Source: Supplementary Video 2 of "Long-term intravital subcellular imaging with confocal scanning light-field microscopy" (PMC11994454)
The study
The authors build a 3D fluorescence microscope, csLFM, which adds line-confocal illumination to scanning light-field microscopy (sLFM) to reject out-of-focus light, and test it in living mice, zebrafish and Drosophila.

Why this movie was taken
The spleen is dense, strongly fluorescent in the background and sensitive to light. The exposed spleen of an anaesthetised wild-type C57BL/6J mouse was imaged (63x/1.4 oil objective, inverted system). Antibodies injected intravenously label natural killer (NK) cells (NK1.1, green) and macrophages (F4/80, magenta). Part I, per its title card, compares sLFM, unscanned confocal light-field (cLFM) and csLFM. Later frames show a boxed 3D rendering of a small region over time, with a clock (apparently h:min:s, 00:25:30 at the end) and a 20 µm scale bar there. Arrowheads label retraction fibers (thin strands left by moving cells) and migrasomes (vesicles associated with such fibers). Frame interval and exact layout of every part are not known.

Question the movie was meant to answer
How do the three imaging methods compare in this tissue, and how do NK cells behave around macrophages over time?

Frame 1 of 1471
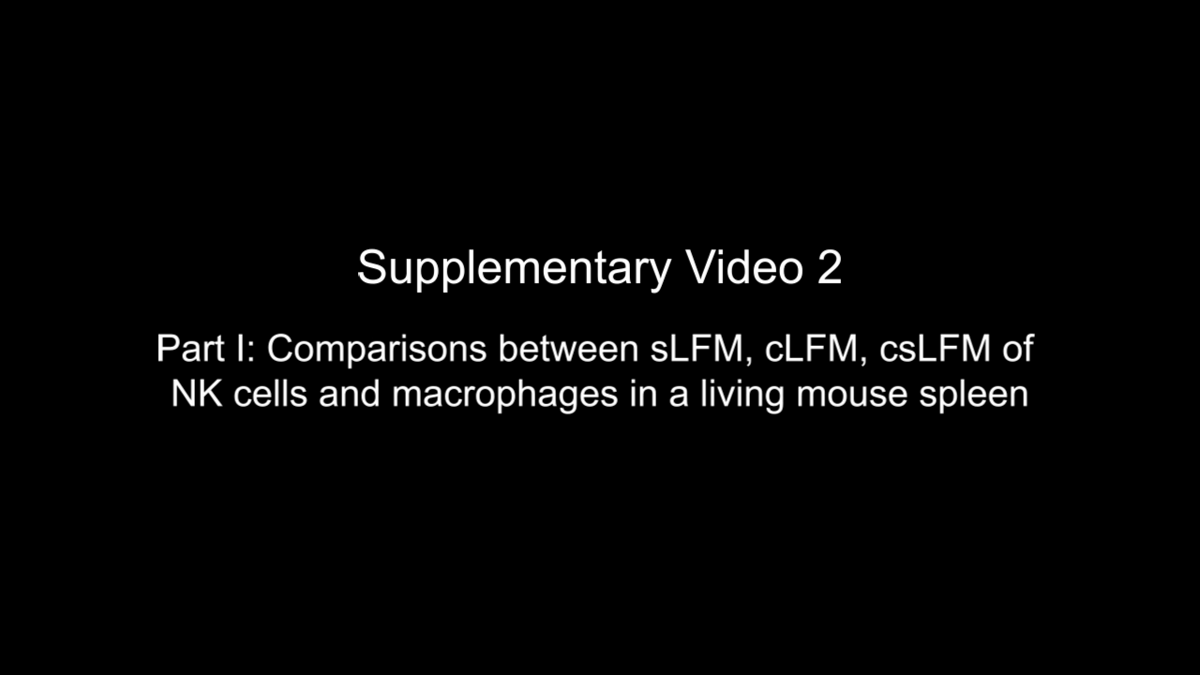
The system is the spleen of a living, anaesthetised mouse, where blood is filtered through tissue packed with immune cells. In the red pulp, known from other work to be rich in F4/80-positive macrophages, blood leaves open-ended vessels and percolates through a reticular meshwork before re-entering venous sinuses. The macrophages there are largely resident, and they clear aged red cells and recycle iron. NK cells are mobile lymphocytes that enter from the blood and probe neighbours through activating and inhibitory receptors; macrophage cytokines such as IL-12, IL-15 and IL-18 can prime them. Because the circulation is open, injected antibodies can reach both cell types. They mark surface membrane, so thin protrusions may show, though NK1.1 also occurs on some NKT cells and antibody binding could itself alter behaviour.

The experiment asks which method resolves these cells against the spleen's bright background, and then how NK cells move around macrophages. A crawling cell can pull adhesive membrane into retraction fibers, on which migrasomes may swell, so fine membrane detail matters.

This frame is only the title card announcing the comparison. It shows no cells, so the tissue's starting state, including whether NK cells are moving or touching macrophages, is still unknown.

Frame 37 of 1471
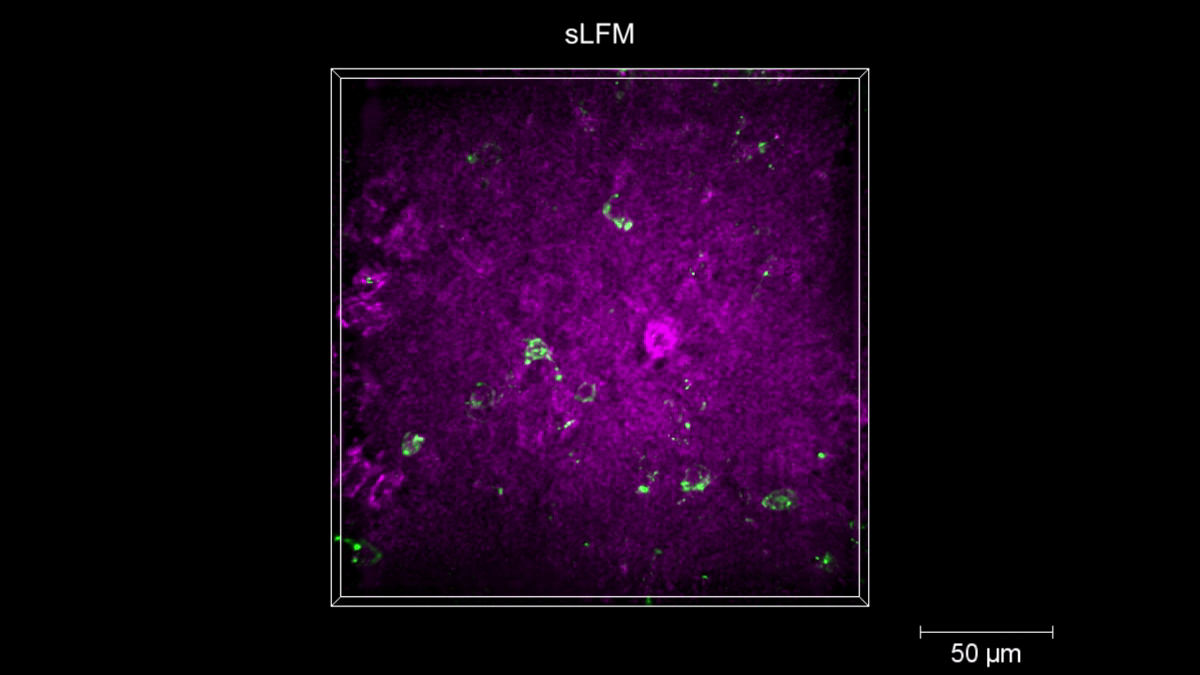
The spleen now shows NK cells scattered singly through macrophage-rich tissue, about a dozen or more across roughly 200 µm, as expected for patrolling lymphocytes rather than a packed cluster. NK1.1 outlines several cells as rings about 8–12 µm wide, consistent with surface labelling around an unstained interior. The label is patchy, however: one curved cell carries most of it at one end, and others have bright caps. This could reflect polarised, crawling cells, or the bivalent antibody clustering and internalising its receptor.

One NK cell extends a beaded strand to a bright dot about 13 µm from its centre, possibly a retraction fiber, though a single view cannot show that the cell moved. Other loose dots could be migrasomes, debris or antibody taken up by phagocytes.

F4/80 resolves only one bright ring-shaped cell and some folded outlines at one edge. The surrounding haze is probably largely out-of-focus macrophage signal, so NK–macrophage contact cannot yet be judged.

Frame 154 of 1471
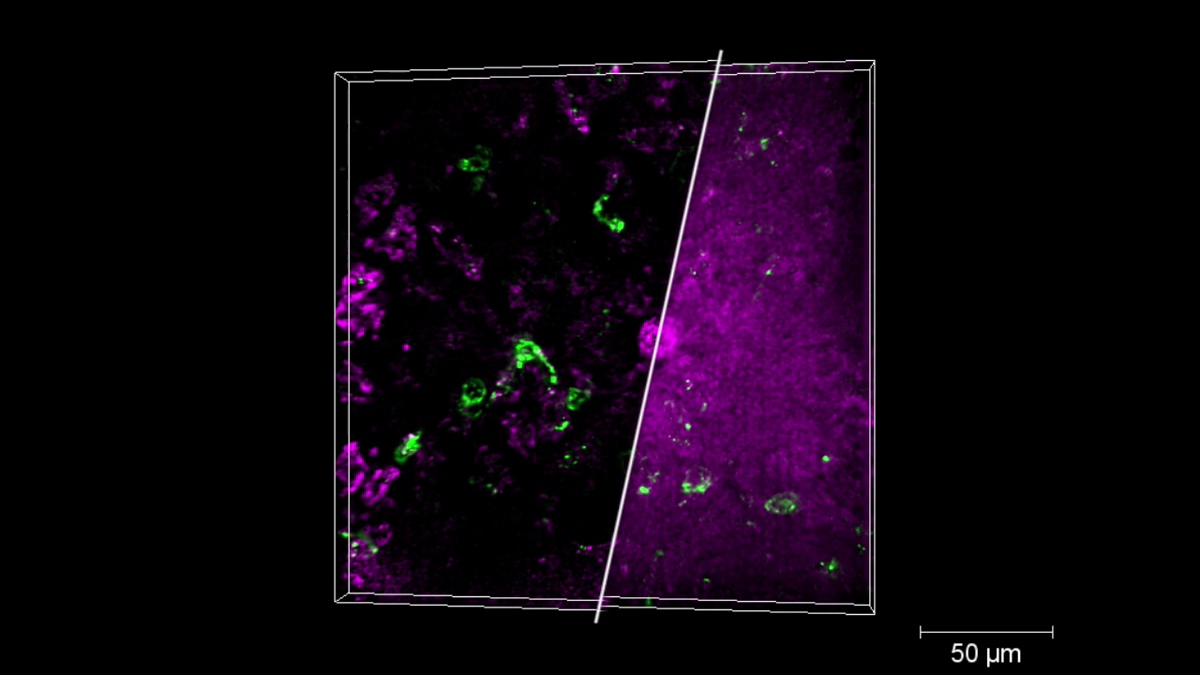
The NK cells stay in place while the view turns and then switches to an unlabelled, background-rejecting reconstruction, so this interval shows tissue organisation rather than migration. With the haze gone, F4/80 resolves into separate lobed patches along one edge and fainter fragments deeper in, consistent with individual macrophages whose folded membranes spread through the meshwork. This supports the earlier reading that most of the haze was out-of-focus signal.

Three NK cells lie within about 30 µm of one another, with F4/80 fragments between them, and another NK cell lies close to an edge macrophage. Such proximity would allow receptor probing or local cytokine exchange, but does not demonstrate contact.

The strand from the NK cell now looks almost continuous with its body, strengthening the case for a real membrane extension, either a protrusion or a trailing fiber. Its beads and the cell's punctate rim look thicker and brighter, perhaps because dim NK1.1 is displayed more strongly once the haze is removed, since F4/80 detail becomes finer in the same view. Migrasomes remain unproven.

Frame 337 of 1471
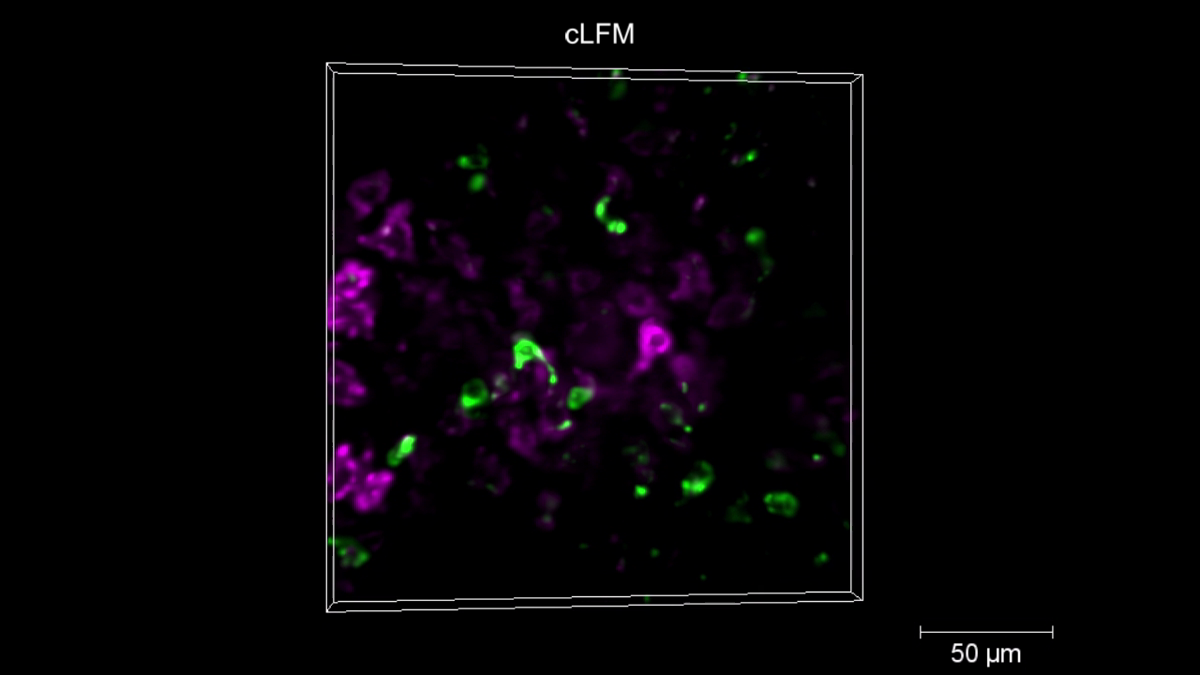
The NK cells and macrophages do not visibly move. The same volume is shown first by csLFM and then by cLFM, so what changes is the detail, not the tissue. The haze-free view of the NK cell and its strand is now labelled csLFM.

In csLFM, NK1.1 breaks into puncta around the NK cell rims, which fits receptor clusters or membrane folds, possibly enhanced by antibody crosslinking. One line of NK1.1 dots, roughly 18 µm long, has no clear cell body and could be membrane left by a departed cell. A bright F4/80 cell about 12 µm wide sends thin processes toward scattered NK1.1 dots. These could be shed membrane or antibody being taken up, but uptake is not shown.

In cLFM the dotted line smears into a faint streak beneath a rounded blob, and rims fuse into solid caps. Migrasome-sized structures therefore cannot be judged there.

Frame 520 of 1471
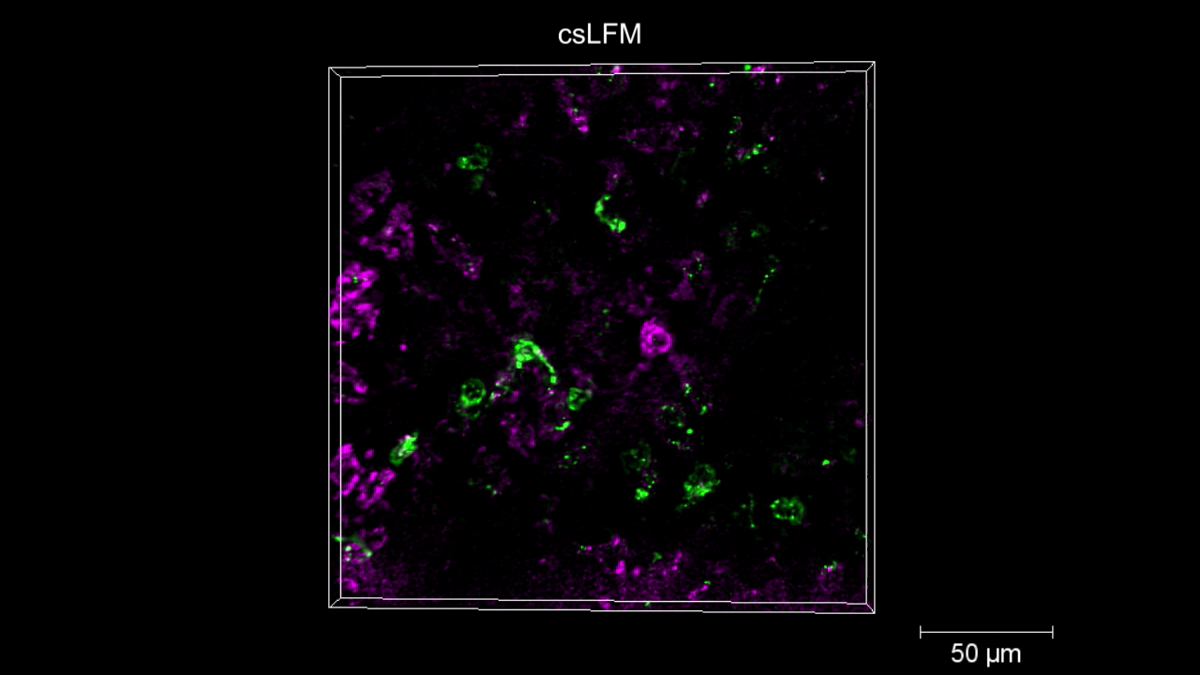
The NK cells and macrophages again hold their positions. The same volume returns from cLFM to csLFM, so this interval adds membrane detail but no behaviour. The strand from the curved NK cell persists in both reconstructions, about 15 µm long and beaded near its tip, which supports a real extension. Its direction of growth or retraction remains unknown.

A compact NK1.1 spot resolves into puncta beside a dim, dotted ring, perhaps a weakly labelled NK cell with clustered receptor or a cell shedding membrane. The dotted line lies below faint NK1.1 puncta where cLFM showed a blob, so it may belong to a dim cell rather than be left by a departed one, as I suggested.

One elongated NK cell near an edge macrophage carries both labels at one tip. This could be macrophage membrane pressed against it or acquired, but projection overlap is equally possible. F4/80 appears along another edge, probably macrophage fragments missed by cLFM, though its fine grain may be noise.

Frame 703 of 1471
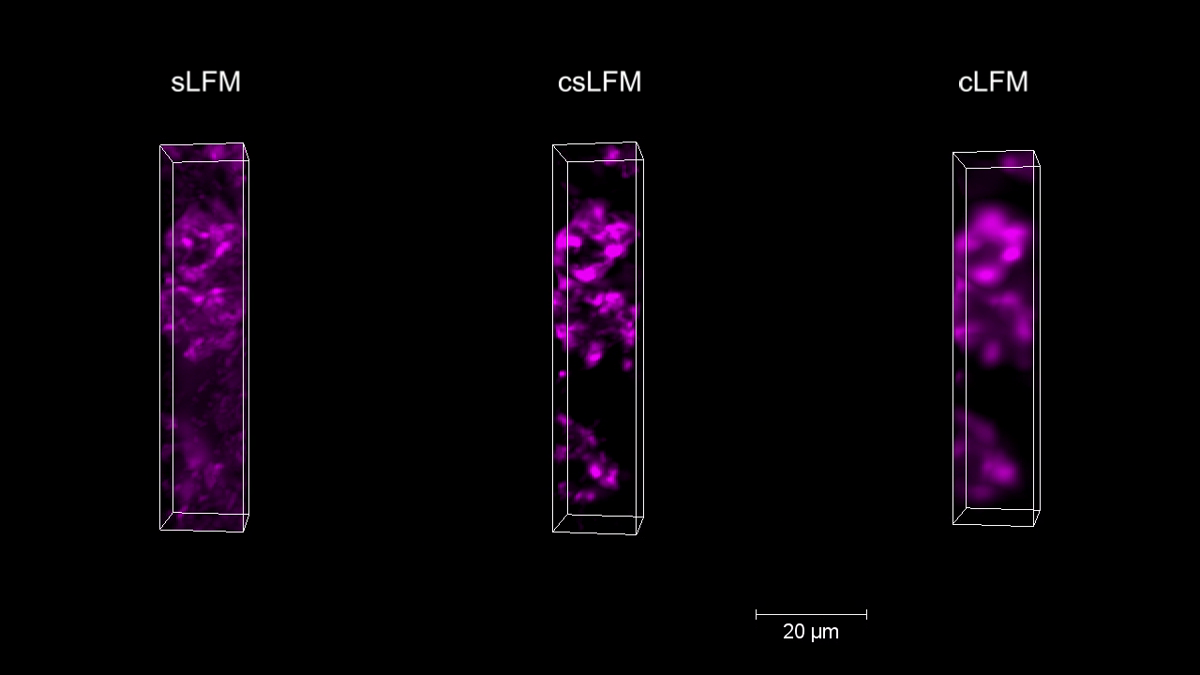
The spleen shows no cell behaviour here. The view closes in on edge macrophages in the same volume, now with F4/80 alone, so it bears on how their membrane is organised. In csLFM the upper patch, about 30 µm long, resolves into curved bands and 1–3 µm clumps around dark pockets. Its upper part encircles a void, which would suit an unstained nucleus or engulfed cargo. The patch may be two adjoining macrophages rather than the single cell I implied for each lobed patch. The clumps are probably folded membrane or internalised antibody, and background rejection may exaggerate the gaps between them.

A second F4/80 cluster, about 15 µm long, lies roughly 10 µm beyond. Haze nearly hides it in sLFM, but cLFM shows it as a smooth blob, so it is probably real macrophage membrane.

Before NK1.1 was removed from view, a few NK1.1 dots lay over the upper patch. They could be captured NK membrane, antibody taken up by the macrophage, or overlap in depth.

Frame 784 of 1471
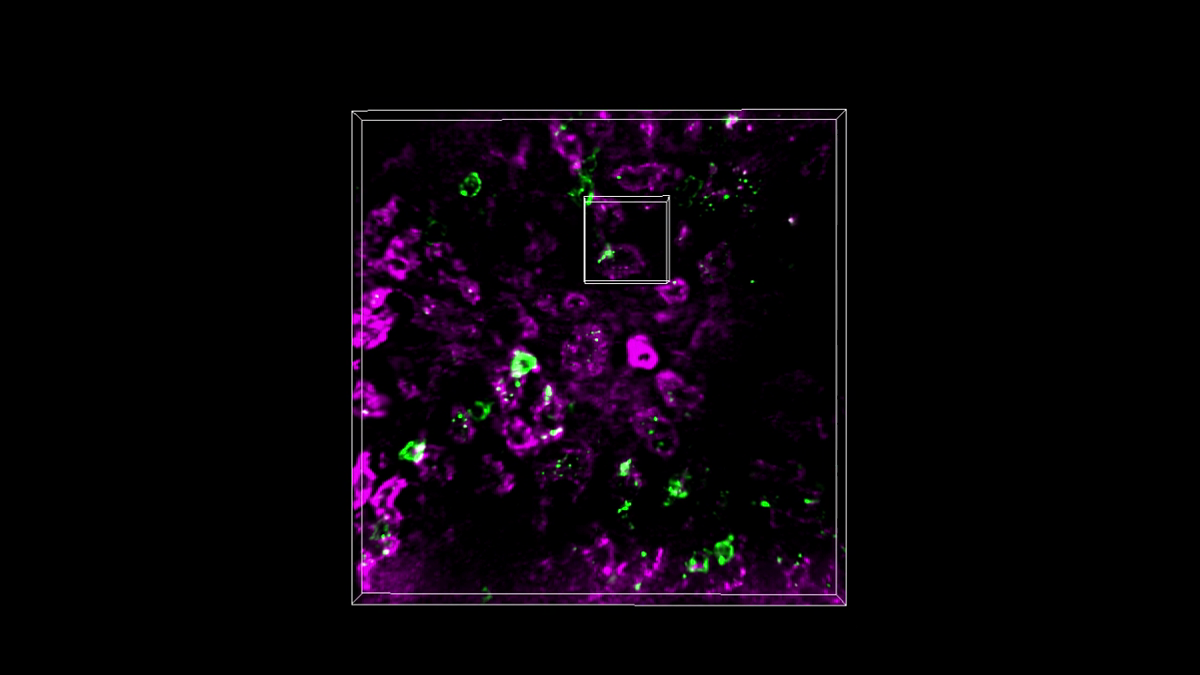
The spleen now shows macrophages across the tissue, with NK cells and NK1.1 fragments among them, but no cell moves as the view closes in. A title introduces migrasome delivery between NK cells and macrophages. The edge macrophages and the bright ring-shaped F4/80 cell recur, so this is the same field, while the NK cells lie in different places, so it is another time point. Resident phagocytes have stayed while NK cells moved. Many F4/80 outlines, roughly 10–20 µm wide, surround dark interiors, suggesting macrophage surfaces around unstained nuclei and cytoplasm.

An NK cell about 11 µm wide abuts a macrophage cluster dotted with NK1.1, some of it overlapping F4/80. Other NK1.1 puncta lie within macrophage outlines away from any obvious NK cell. This favours phagocyte-associated material over purely loose debris, but migrasomes, other shed membrane and directly captured antibody all remain possible.

In the boxed region, about 35 µm across, a branched NK1.1 body touches or overlaps the rim of a macrophage. In other systems, migrasomes form on retraction fibers, carry signals and can be engulfed by neighbours. Neither release nor uptake has been seen here yet.

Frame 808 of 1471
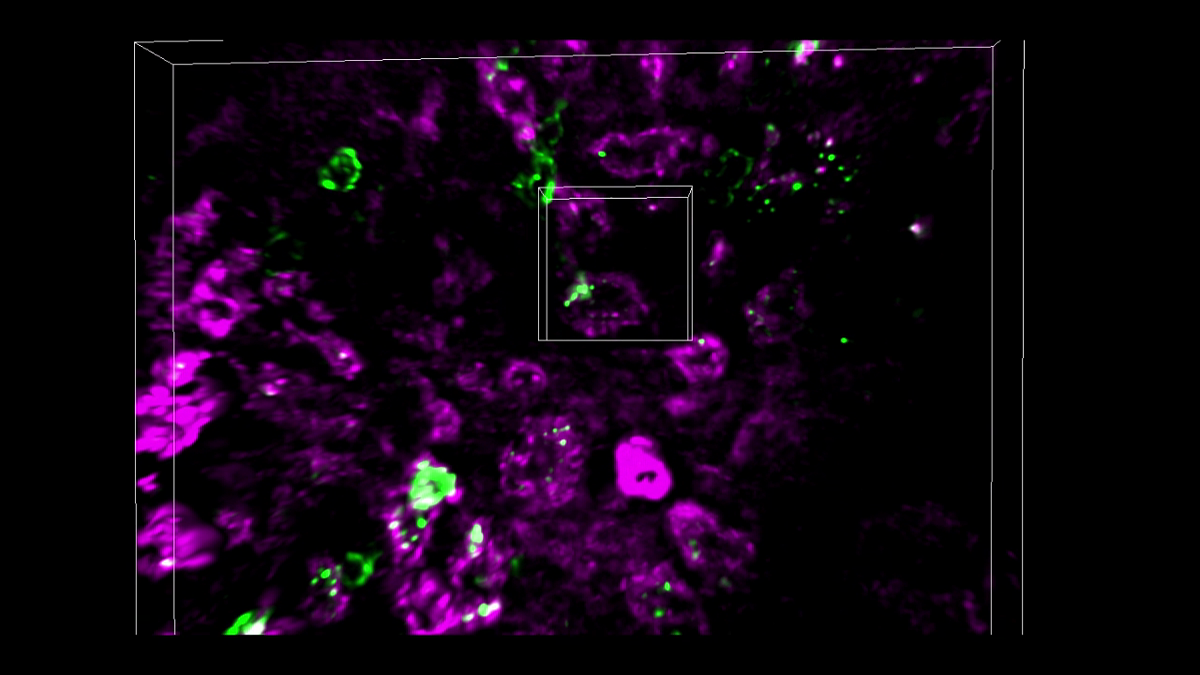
The NK cells and macrophages hold their relative positions while the view enlarges, so this interval shows how NK1.1-bearing membrane is distributed, not its release or transfer.

In the boxed region, the branched NK1.1 body spans only about 7 µm with short arms and no clear ring. It sits at the rim of a roughly 18 µm macrophage, so it may be an NK cell fragment or protrusion rather than a whole cell. Elsewhere, a C-shaped NK cell lies beside a macrophage outline dotted with NK1.1 puncta, and the bright NK cell has a trail of puncta next to it, several overlapping F4/80. Puncta close to both cell types fit local shedding followed by capture, possibly as migrasomes. However, macrophages could also have bound antibody through Fc receptors, and projection may create some of the overlap. Only tracking these puncta over time could separate these explanations.

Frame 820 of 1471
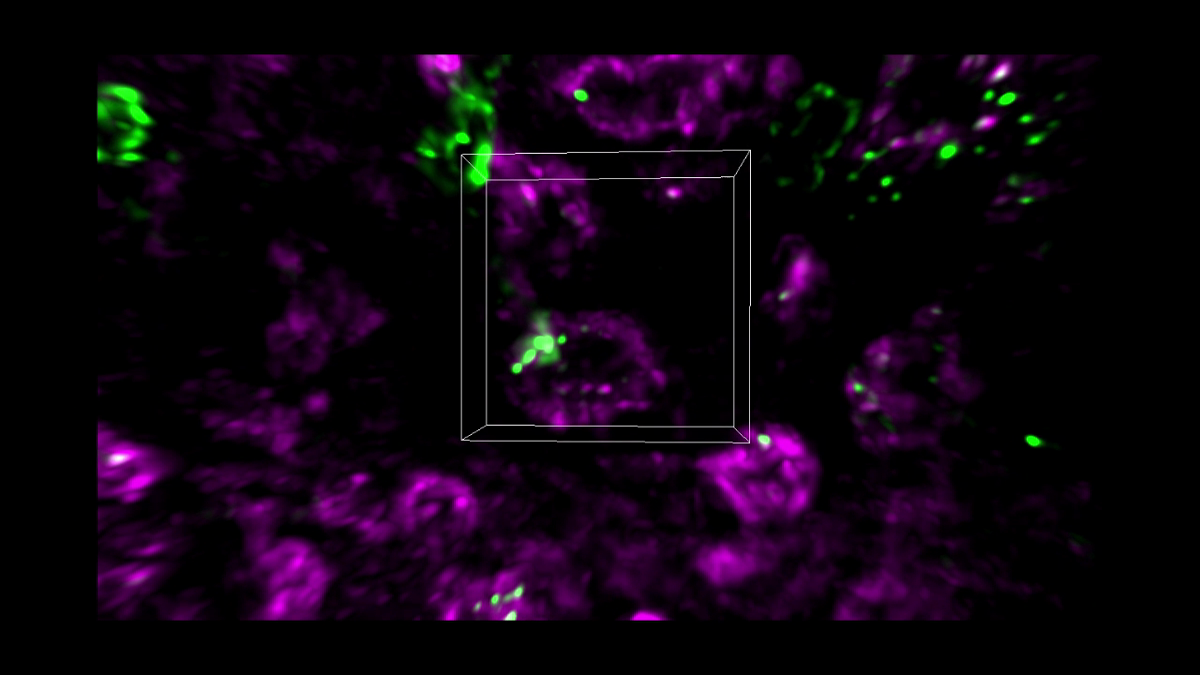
The NK cells and macrophages keep the same relative positions as the view closes in, so no migration, release or uptake occurs here; what becomes clearer is the membrane at one NK–macrophage interface.

The boxed NK1.1 body, which I described as having short arms, now separates into a diffuse patch and a short row of beads about 1–2 µm wide, lying across the macrophage's rim, with another bead just beyond. That size falls within the range of migrasomes in other systems, and beads in a row would suit vesicles on a retraction fiber. However, clustered receptor on a thin protrusion would look the same, and no fiber is resolved between them. The macrophage carries F4/80 around a dark interior and in a row of dots inside it, perhaps folded or internalised membrane.

An NK cell with irregular, branched NK1.1 label reaches the box's corner, roughly 20 µm from the beads. It is a possible source, but no trail links them.

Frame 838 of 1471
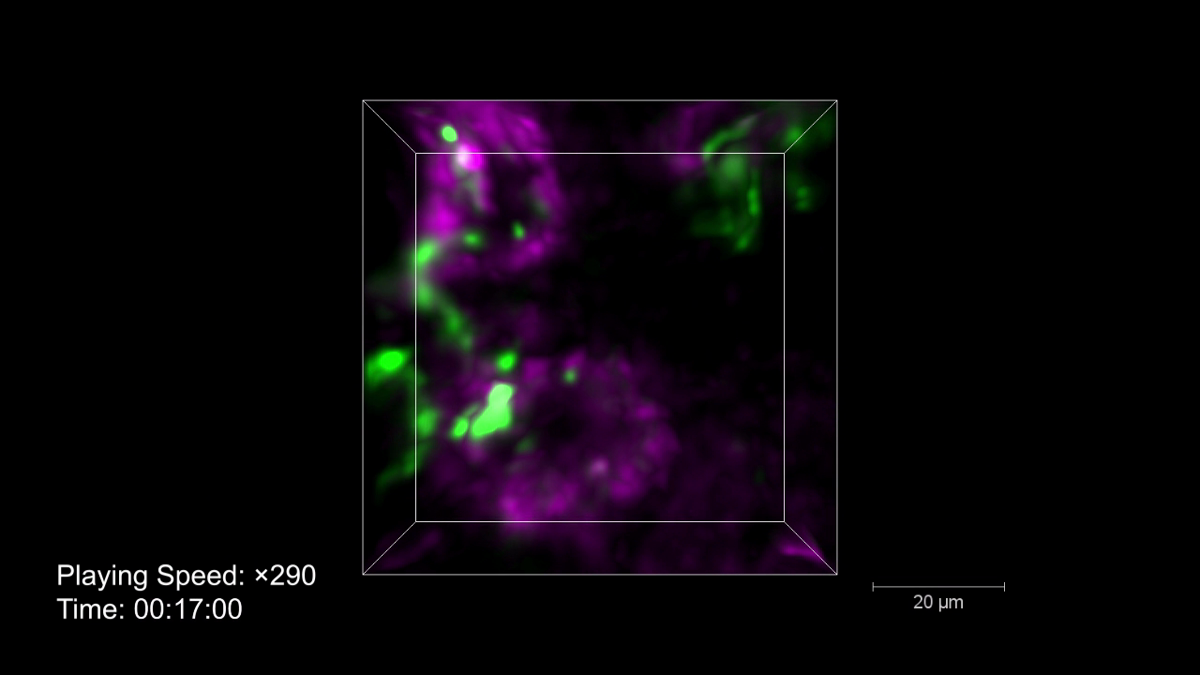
The NK cells are now moving past comparatively stationary macrophages, the first continuous behaviour in this tissue, over 2.5 min by the movie's clock. One NK cell appears beyond the upper macrophage's far side by 15:30 and advances roughly 5 µm by 17:00, about 3–4 µm/min, a slow crawl for a lymphocyte. Another appears beside the lower macrophage, also by 15:30, while the NK cell at the box's corner, a candidate source of the beads, leaves.

The NK1.1 beads stay at the lower macrophage's rim but gather into a compact, elongated body with a few separate dots. This fits a fiber or protrusion retracting, or the macrophage gathering captured membrane. Between the two macrophages, diffuse NK1.1 sharpens into a beaded strand about 8 µm long, perhaps a retraction fiber, or the edge of the NK cell now arriving beside the lower macrophage. F4/80 outlines also change, so tissue shift in depth could contribute, and uptake is unproven.

The 20 µm bar printed here makes everything nearly twice as large as the overview's bar did. I keep the overview scale, because it gives NK cells about 10 µm wide and a lower macrophage about 20 µm wide, as expected for a lymphocyte and a single macrophage.

